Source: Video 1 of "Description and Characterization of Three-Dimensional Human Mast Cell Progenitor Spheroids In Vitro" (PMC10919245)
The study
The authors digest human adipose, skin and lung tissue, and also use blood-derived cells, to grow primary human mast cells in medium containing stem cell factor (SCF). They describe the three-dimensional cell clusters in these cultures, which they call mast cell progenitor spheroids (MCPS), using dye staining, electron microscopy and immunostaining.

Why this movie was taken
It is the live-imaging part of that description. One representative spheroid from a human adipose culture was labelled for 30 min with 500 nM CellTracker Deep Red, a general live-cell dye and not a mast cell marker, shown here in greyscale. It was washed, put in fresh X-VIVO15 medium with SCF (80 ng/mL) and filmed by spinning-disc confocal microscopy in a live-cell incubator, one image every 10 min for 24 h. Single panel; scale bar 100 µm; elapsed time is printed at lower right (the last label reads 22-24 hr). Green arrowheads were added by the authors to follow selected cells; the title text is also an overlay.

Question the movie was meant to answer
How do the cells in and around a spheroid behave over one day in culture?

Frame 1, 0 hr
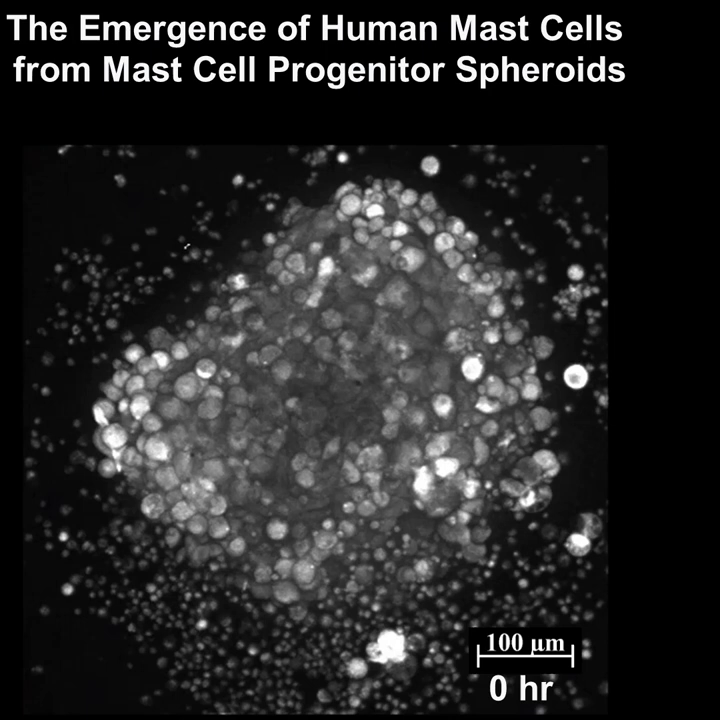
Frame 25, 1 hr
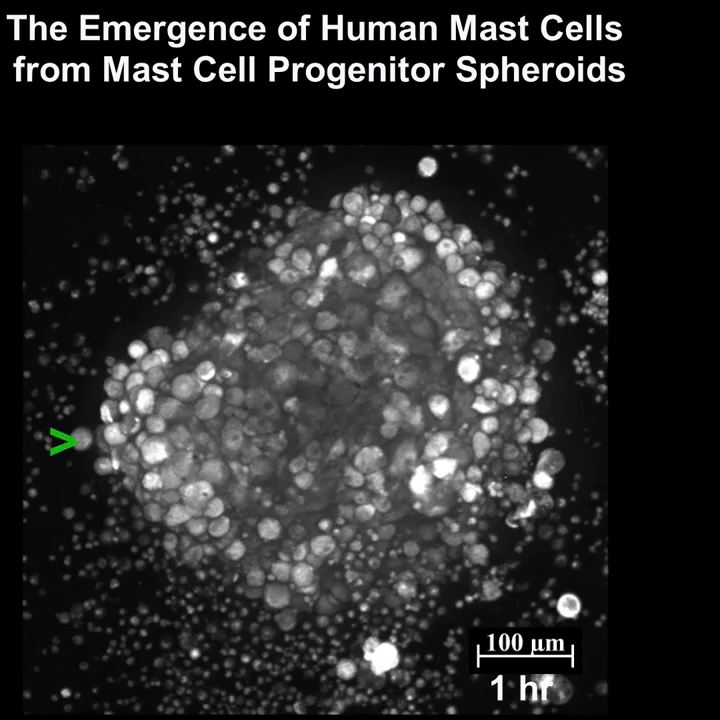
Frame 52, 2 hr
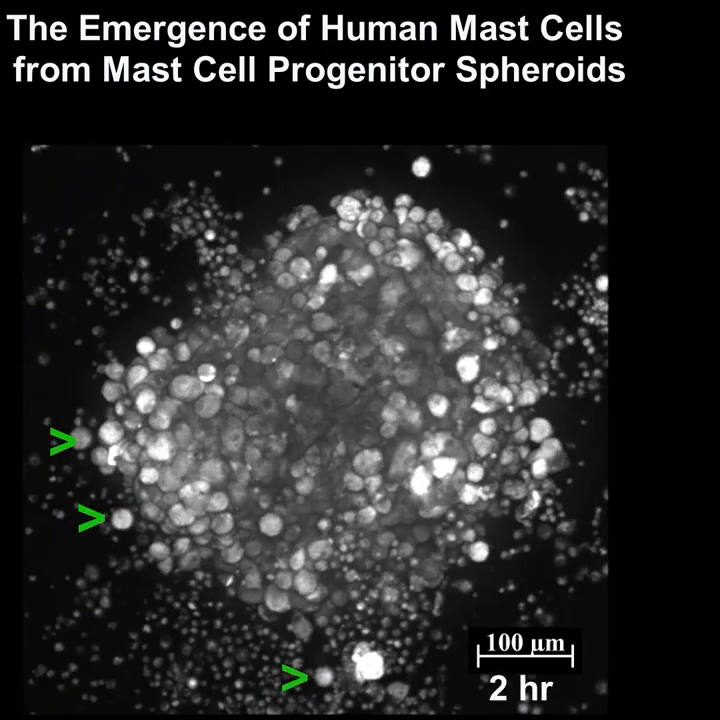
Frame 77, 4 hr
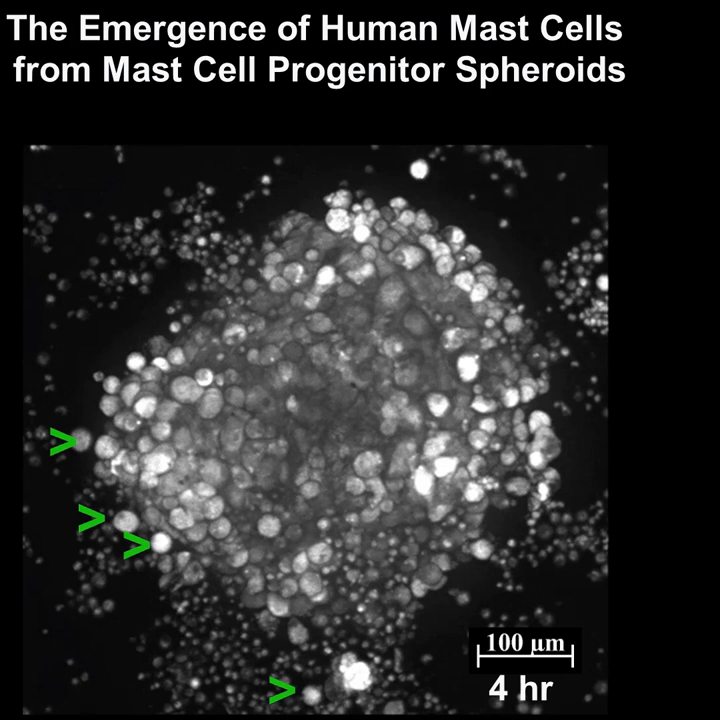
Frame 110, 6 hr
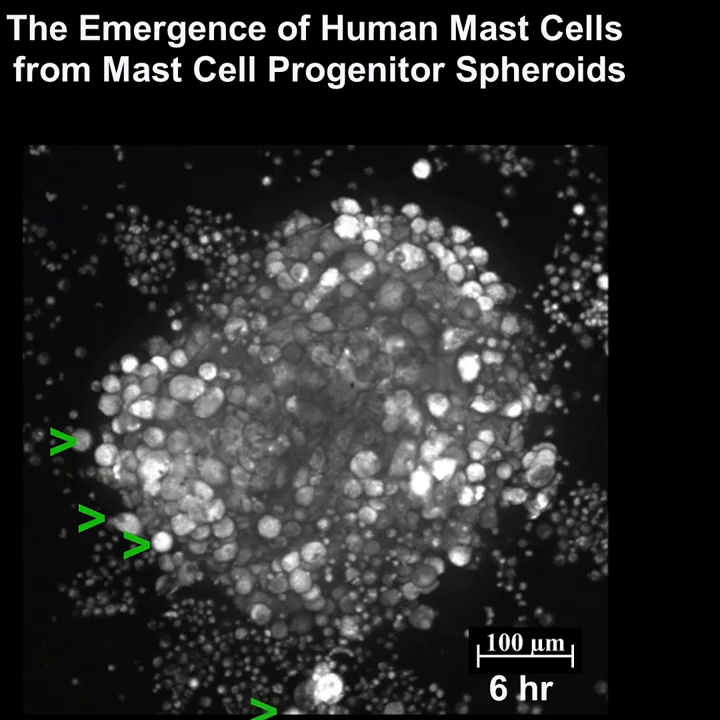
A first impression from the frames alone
The spheroid may grow out toward a stationary marked cell and re-capture it. Seen: the first marked cell hardly moves all day, but the blunt flank beside it becomes a pointed tip that reaches it from about 16-18 hr, with a bright strand in the tip. Meanwhile cells on the opposite lower flank draw in or are lost from view. Inference: part of the relation between marked cells and margin is set by the spheroid spreading, so separation could be reversible and the cell could act as an anchor. This is nearly the reverse of emergence.

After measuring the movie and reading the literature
Strand extends past a cell already at margin
A cell marked as having emerged from a mast cell cluster came into view in one step beside the cluster's edge and stayed within a few micrometres of it all day, while a thin bright strand later grew out past it; this single event gives no sign that the strand aimed for, or anchored on, that cell.

What cannot be tested comes first. There is one movie, one strand, no depth information, no mast cell marker and no inhibitor. Whether a cell entered from outside or slid off the top of the spheroid, what the strand is, and whether anything attracts it are therefore open.

The authors read this movie as mast cells emerging. The first reader saw nearly the reverse: a marked cell stays put while the spheroid grows a tip that recaptures it.

Part of the observation is real. Once parked, cell 1 moves no more than 2 px from 1.3 to 24 h. A bright strand extends about 15-17 um at the left rim over roughly 15.5-18.5 h. The right flank recedes and the lower-left advances, though the size of the right-side loss depends on threshold. Contact between cell 1 and the rim becomes steadier after 16 h.

The interpretation is not supported. Cell 1 is absent for the first hour, then appears in one step next to the rim. Its median gap is already only 1.2-4.0 px before 14 h, falling to 0.1-1.2 px after 16 h. No large gap is closed. The strand passes the cell rather than stopping on it, and the cell is not displaced. The margin around it is ordinary: its advance during strand growth ranks 10th or 16th of 36 sectors. Interior cells on the left are almost still over 10-23.8 h, although they did move left earlier, at 4-10 h, so some earlier spreading is possible.

I then counted all marked cells. Six of 8 appear in a single 10-min step and 0 of those 6 is seen leaving the spheroid in the plane. By eye, 4 of 6 stay at the rim. Two of 6 move away, one by about 110 px; this fits the authors' reading and counts against a simple inward traffic. Cell 2 shows a gap of 3-9 px closing to lasting contact by 6 h, without any strand and 12 h earlier.

The simplest account is ordinary remodelling of an aggregate rim, with a bright elongated cell moving past a neighbour. Entry of cells into the focal plane may contribute and cannot be excluded.

The paper, read in full with both figures, measures none of this, although it mentions spheroids that 'attach to the MC'. Mast cell aggregation through CADM1 and outgrowths from cancer clusters towards neighbours are known. What remains is a small caution: in this movie the origin of the marked cells is mostly not seen.

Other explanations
1) Directed capture or anchoring (about 10%). For: steadier contact after 16 h; the strand passes beside the cell. Against: it overshoots, cell 1 is not pulled, the gap was already small, and the sector advance is ordinary. n=1.
2) Focal-plane entry instead of extension (about 20%). For: 6 of 8 marked cells appear in one step; brightness rises about 25% over the day. Against: the strand edge moves progressively, and image-to-image change around image 97 is 7.5-8.9 against a median of 8.2. No z-data; cannot be settled.
3) Translation of the whole spheroid: centroid -20 px, but left interior nearly still over 10-23.8 h. A contributor at most.
4) Stage drift: excluded after the first hours only.
5) Emergence followed by recapture: 0 of 6 one-step cells are seen detaching in the plane, and 2 of 6 later move away from the rim, which fits the authors' emergence at least as well. An unseen departure from the upper surface is possible for all 6.

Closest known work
Nearest opened: PMC10483614 (passages). Cancer clusters in Matrigel send actin-rich protrusions and multicellular outgrowths towards neighbours; 6 of 30 cell lines move markedly this way, with evidence of non-random motion and inhibitor tests. Same: aggregate outgrowth meeting a neighbour. Differs: cancer cells in 3D gel over weeks, with the direction tested.
PMC3400039 (passages): human mast cells aggregate homotypically through CADM1. Same: mast cells join clusters. Differs: end-point aggregate sizes, no margin followed.
PMC10919245 (source, opened in full): same movie, read as emergence.
PMC8074759 and PMC3631237: search abstracts only.
Left as new: only a measured description of one rim event in a human mast cell spheroid. Six searches found no such film; not exhaustive.

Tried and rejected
PIV was noisy, with a weak mean leftward drift of 0.4-0.6 px/h and no clear expansion; not main evidence. The threshold-60 profile is unstable at the dim lower right. Tracking of the lower-left marked cell jumped between objects; its gaps are not used, and it was checked by eye instead. Correction to the first draft: 'larger advances without a marked cell' rested on sectors partly near other marked cells (cells 2, 3 and the x 97 cell lie on the lower-left rim), so it is withdrawn and replaced by the rank in a check. 'Traffic towards the spheroid' is also narrowed, because 2 of 6 one-step cells move away. Drift after the first hours, splicing near 16 h and bleaching were checked and rejected. The gap method finds a visible gap (cell 2 at 2-3 h).

